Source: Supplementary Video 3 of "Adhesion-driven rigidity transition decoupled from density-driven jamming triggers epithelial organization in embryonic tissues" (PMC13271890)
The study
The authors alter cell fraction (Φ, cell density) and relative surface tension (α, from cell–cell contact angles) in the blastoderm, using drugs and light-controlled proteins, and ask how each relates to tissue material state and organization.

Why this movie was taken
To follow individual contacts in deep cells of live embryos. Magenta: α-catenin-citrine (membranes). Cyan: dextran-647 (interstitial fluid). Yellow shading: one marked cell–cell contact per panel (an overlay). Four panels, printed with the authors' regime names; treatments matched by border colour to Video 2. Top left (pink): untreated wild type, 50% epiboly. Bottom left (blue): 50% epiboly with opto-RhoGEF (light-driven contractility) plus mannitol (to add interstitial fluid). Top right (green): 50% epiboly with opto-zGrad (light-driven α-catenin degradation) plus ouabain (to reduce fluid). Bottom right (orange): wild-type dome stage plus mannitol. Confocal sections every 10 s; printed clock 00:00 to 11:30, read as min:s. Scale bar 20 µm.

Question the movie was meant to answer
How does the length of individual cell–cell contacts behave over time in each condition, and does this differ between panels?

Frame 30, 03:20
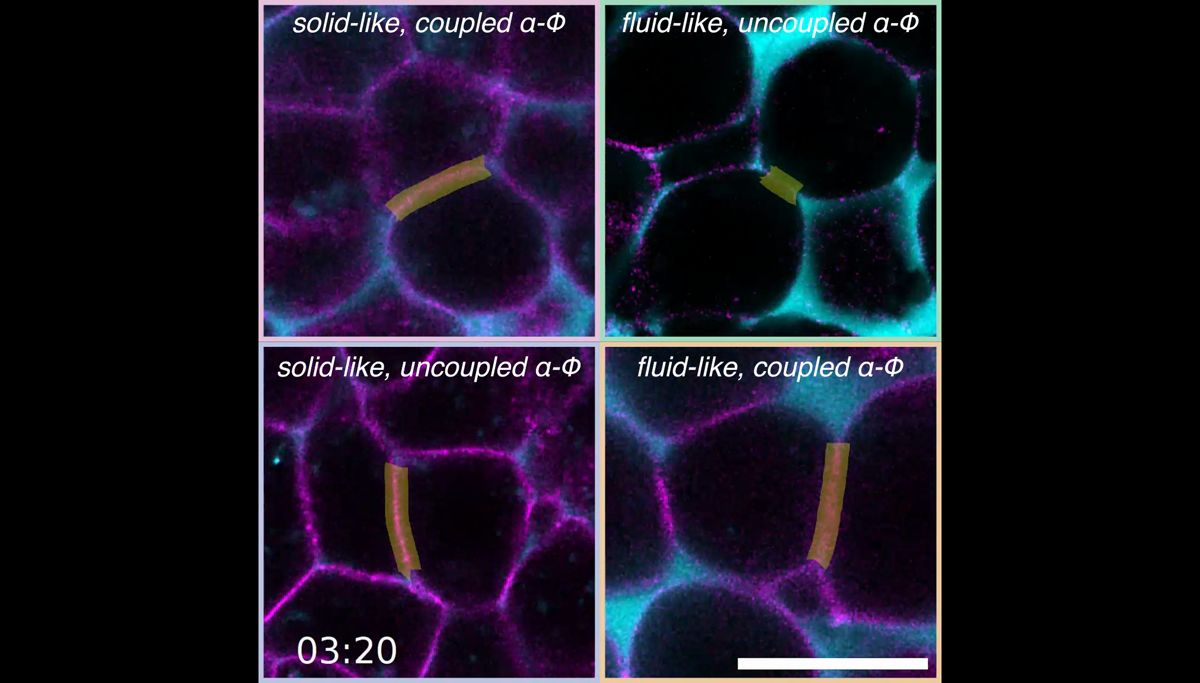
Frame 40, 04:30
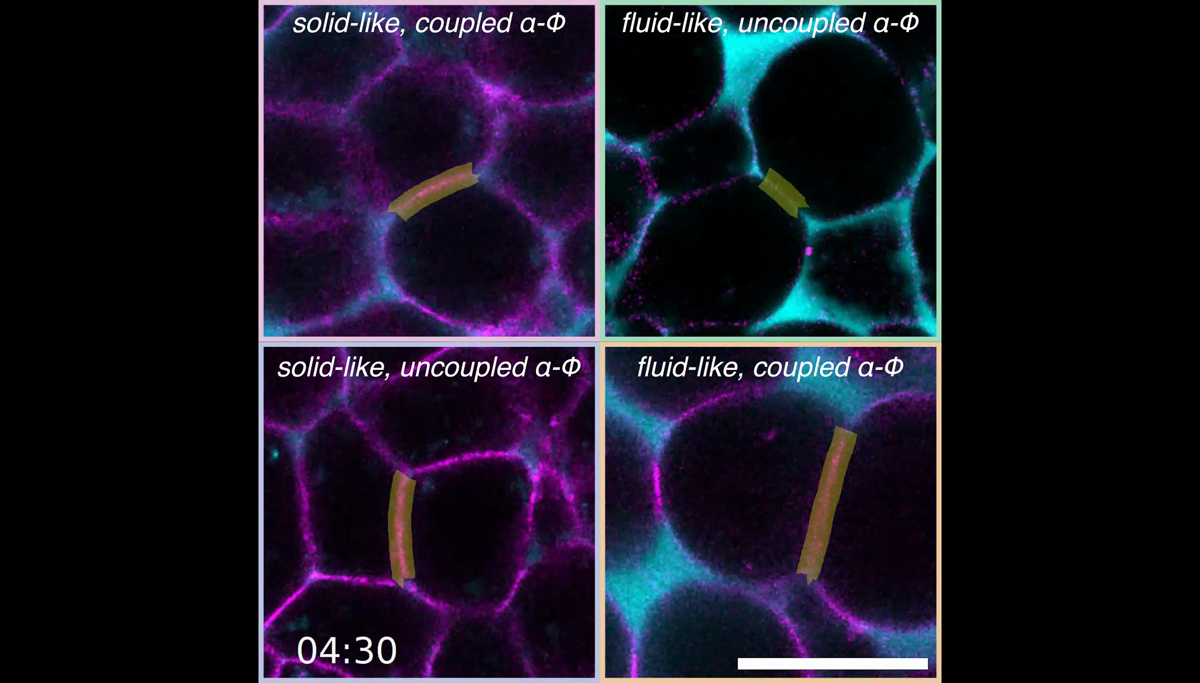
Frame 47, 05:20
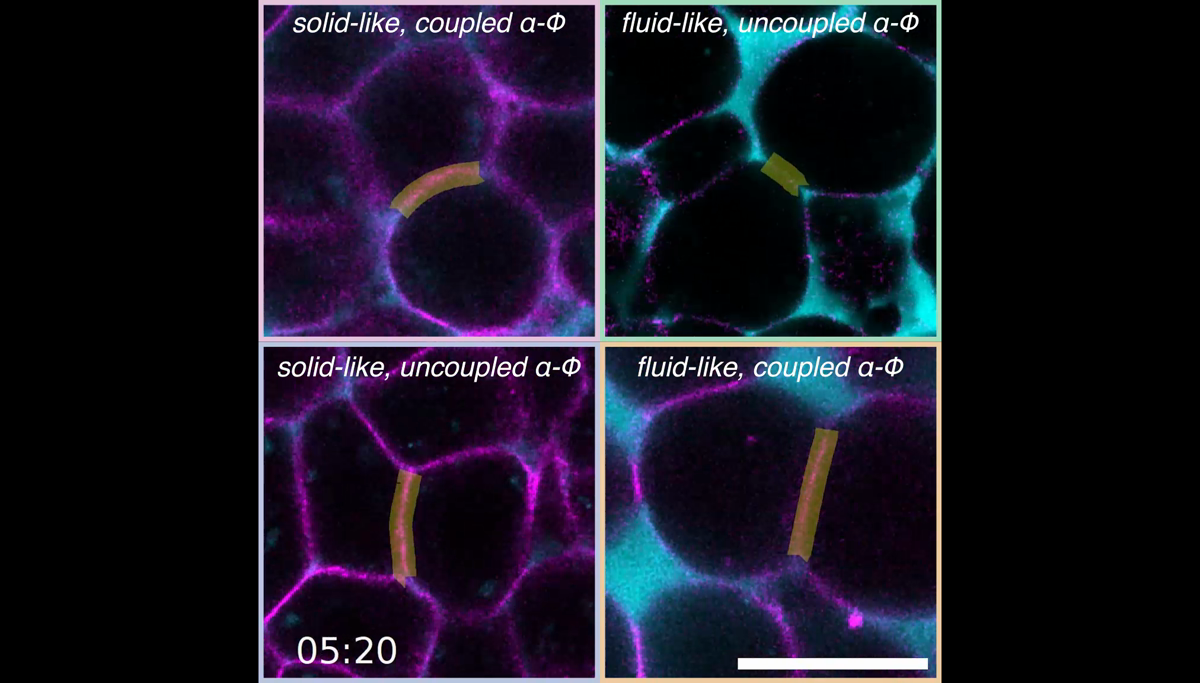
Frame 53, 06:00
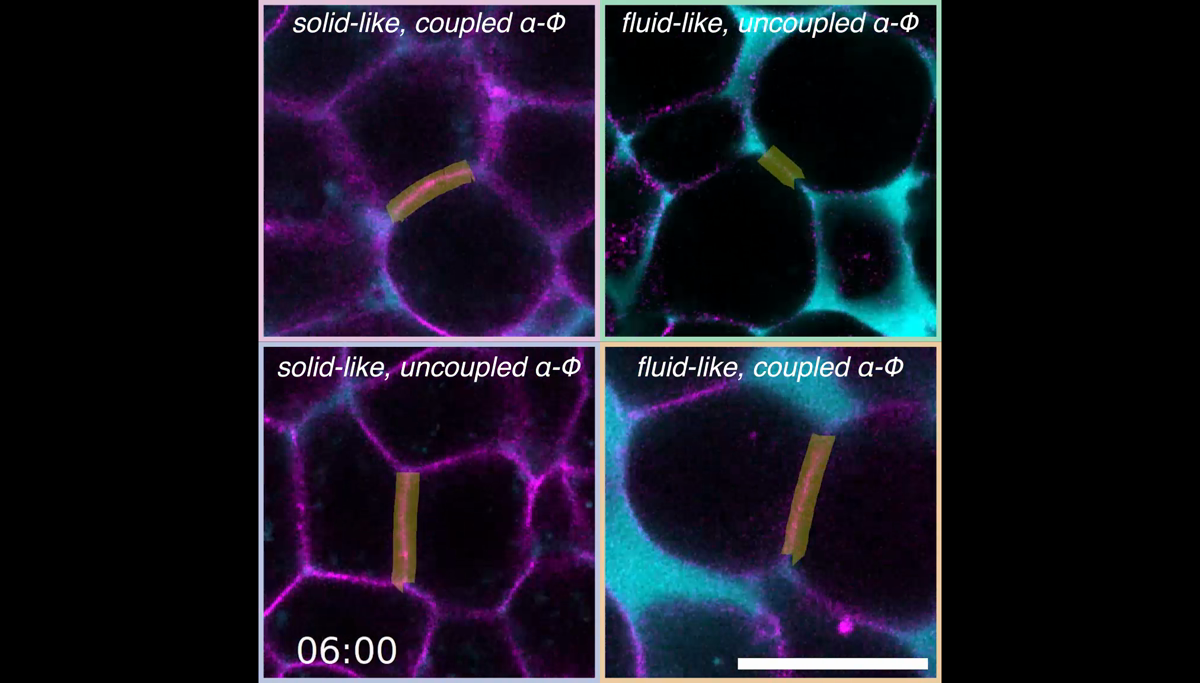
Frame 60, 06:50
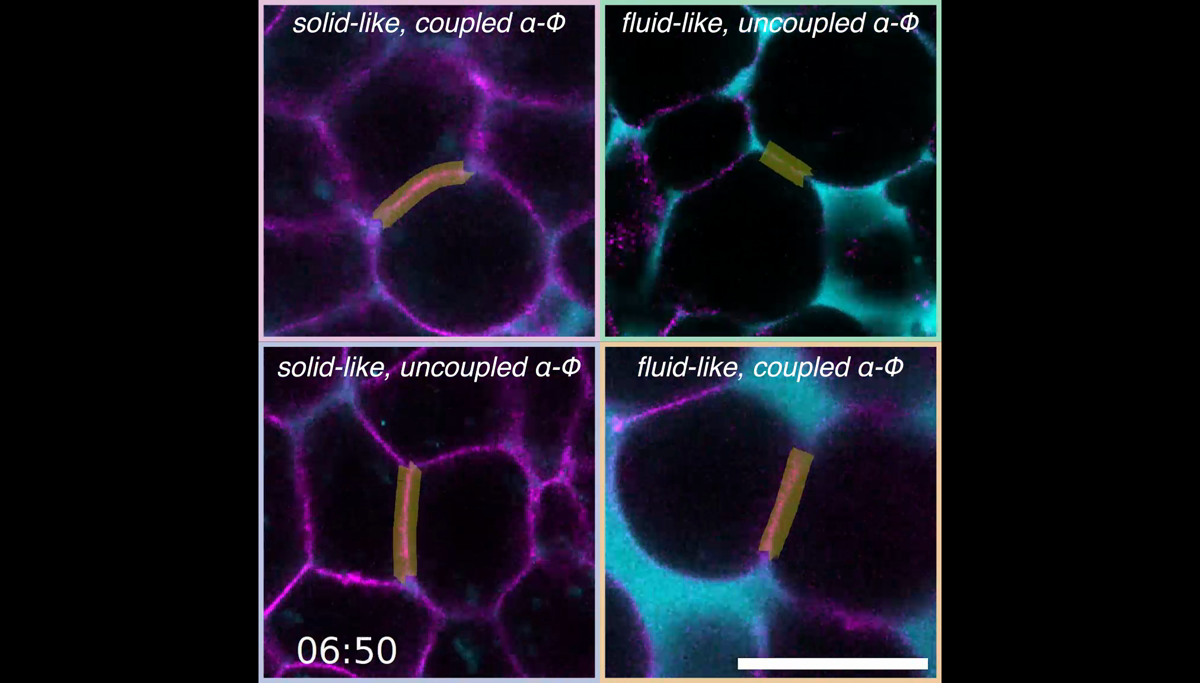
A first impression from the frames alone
A new cell profile inserts beside a stable contact in a solid-like tissue. Seen: near 03:10 a small α-catenin-lined loop appears where this partner meets its outer neighbours. It enlarges, stretches into a narrow wedge with two bright, close membranes by about 04:50-05:30, and becomes a broader cell-like profile meeting others at short interfaces after 06:30. The marked contact stays near 11-12.5 µm through most of this and only later reaches about 14.5 µm. The notes mention only the loop. Inference: a cell may be intercalating from another depth, or a protrusion is being squeezed between neighbours. If a cell inserts, in-plane contact length misses a mode of rearrangement that exists in the solid-like tissue. Depth drift is the main alternative.

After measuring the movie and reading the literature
Small cell slice appears, then its edge fades
In stiffened zebrafish embryo tissue, a small slice of a cell opened between neighbours for about seven minutes and then lost its outer edge, while a nearby cell contact kept almost the same length; one imaging plane cannot tell whether a cell moved in or the plane cut the same cells differently.

The test that would decide this, a z-stack through the site, cannot be run on single-plane recordings. What is seen is 1 event in 1 embryo; why it happens is inferred.

In the opto-RhoGEF plus mannitol panel, a new cell outline opens beside the partner of the marked contact. Video 2 shows the same recording uncropped (match 0.87-0.93 in 7 of 7 frames). Two membranes part at a fluid-bearing junction at about 02:30-03:00, before the stated 03:10. Dextran at the spot falls to 0-4, so the profile is cell material. It widens, narrows to a wedge, and reaches about 6.4 µm near 08:00-08:40, with an area up to about 67 µm2, against about 165-240 for the marked cells. Then its outer wall fades: contrast mostly 44-102 before 09:40, 2-16 at the end, and it blurs into its neighbour. The marked contact stays at 12.0 ± 0.7 µm, later 13.1 ± 0.4.

My best guess, at about even odds, is that a narrow part of an obliquely placed cell entered the thin section and left or tilted away. Cells do pass through the plane in these recordings: 6 of 12 hand-picked other sites show clear appearance or disappearance, but only 1 of 3 in this panel, and none repeats the target's in-and-out course. Against my guess, the loop begins crisp, without the diffuse disc seen at two of those sites.

Slow drift is not cleared. There is no focus jump (similarity flat at 0.90-0.92), but the partner's area drops 12% just as the loop opens and later recovers, the left cell grows by about a quarter, and the largest fluid space shrinks 16%. A whole cell inserting remains possible. I cannot say whether such events are rarer in solid-like tissue: tracking was unreliable and similarity decay is confounded.

In the figures and passages I read, the paper plots variation in contact length from 2D series and does not describe profiles entering the section. It states that 2D is used to approximate 3D. Video 7, the same treatment, is too slow to help. Deep cells moving up, down and sideways during epiboly is established (PMC3744077; PMC5364273). Only its persistence in this engineered tissue would be new, and this movie does not show that. Interest is low: an ordinary kind of event and a modest caution about single-plane readouts.

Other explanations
1. Slow depth drift or tissue movement re-sectioning an existing neighbour, about 25% (raised after the new test). For: partner area -12% at onset then recovery, left cell about +25%, contact 12.0 to 13.1 µm; largest fluid area -16%; one section. Against: registered similarity over 3 unique frames is flat at 0.90-0.92, so no focus jump. That test does not exclude slow drift.
2. Whole cell inserting from another depth, about 15%. For: radial intercalation is common in wild type (PMC3744077); the partner's border with the upper-right profile is replaced by the new profile from about f40; the partner is indented or shrinks as it opens. Against: small size; outer wall fades after 09:40.
3. Bleb-like or squeezed protrusion of an in-plane neighbour, about 10%. For: crisp loop at a fluid-bearing junction, under RhoA activation. Against: no connection to a neighbour seen in plane. Untested.
4. Fluid pocket: rejected, dextran 0-4 inside. Compression artefact: rejected, same event in both encodings.

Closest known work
NEAREST: PMC3744077 (Bensch 2013; opened by passages): 3D nuclear trajectories, sphere to 50% epiboly; first intercalations 28% up, 41% lateral, 31% down, and top-layer cells often moved back deeper. Same: deep cells shift between layers at about this stage. Differs: wild type and MZspg, nuclei, no opto-RhoGEF or mannitol, no contact-length readout. Left as new: only the possibility that this continues in opto-RhoGEF + mannitol tissue, which is not shown here.
PMC5364273 (opened by passages): extensive radial deep-cell intercalation during doming, radially elongated cells with actin-rich protrusive ends. Differs: dome stage, other perturbations.
PMC8055543 (opened by keyword): rigidity percolation; reducing motility did not change viscosity. No such event in the passages read.
PMC4328143 (search result only, a check, not opened): contractility-triggered stable blebs; a lead for rival 3.

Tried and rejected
Automatic watershed and overlap tracking: births/deaths 7/4 (wt50), 3/11 (zGrad), 6/11 (RhoGEF), 4/8 (dome), but full-length tracks only 20, 1, 3, 1. It missed the target and some 'events' were persistent cells (RhoGEF 288,112), so it is not used to compare conditions.
Similarity decay over 36 unique frames: wt50 0.55, zGrad 0.51, RhoGEF 0.47, dome 0.47. Mixes deformation, bleaching (mean red 30.1 to 23.5), brightness and axial change, one embryo each; does not show equal turnover.
Target watershed failed in at least ten frames; width used instead.
Marked-pair areas were meant as a drift control. The outline failed in many frames, more for the left cell, and the valid ones change, so the control did not clear drift; it counted against my first reading and I raised that rival.
Of the 12 sites in a check, 6 were not clear: RhoGEF (100,95) and dome (65,105), (280,251) ambiguous (lateral movement possible), RhoGEF (184,75) persistent, wt50 (196,154) and (259,57) gradual sharpening of a hazy profile already there.

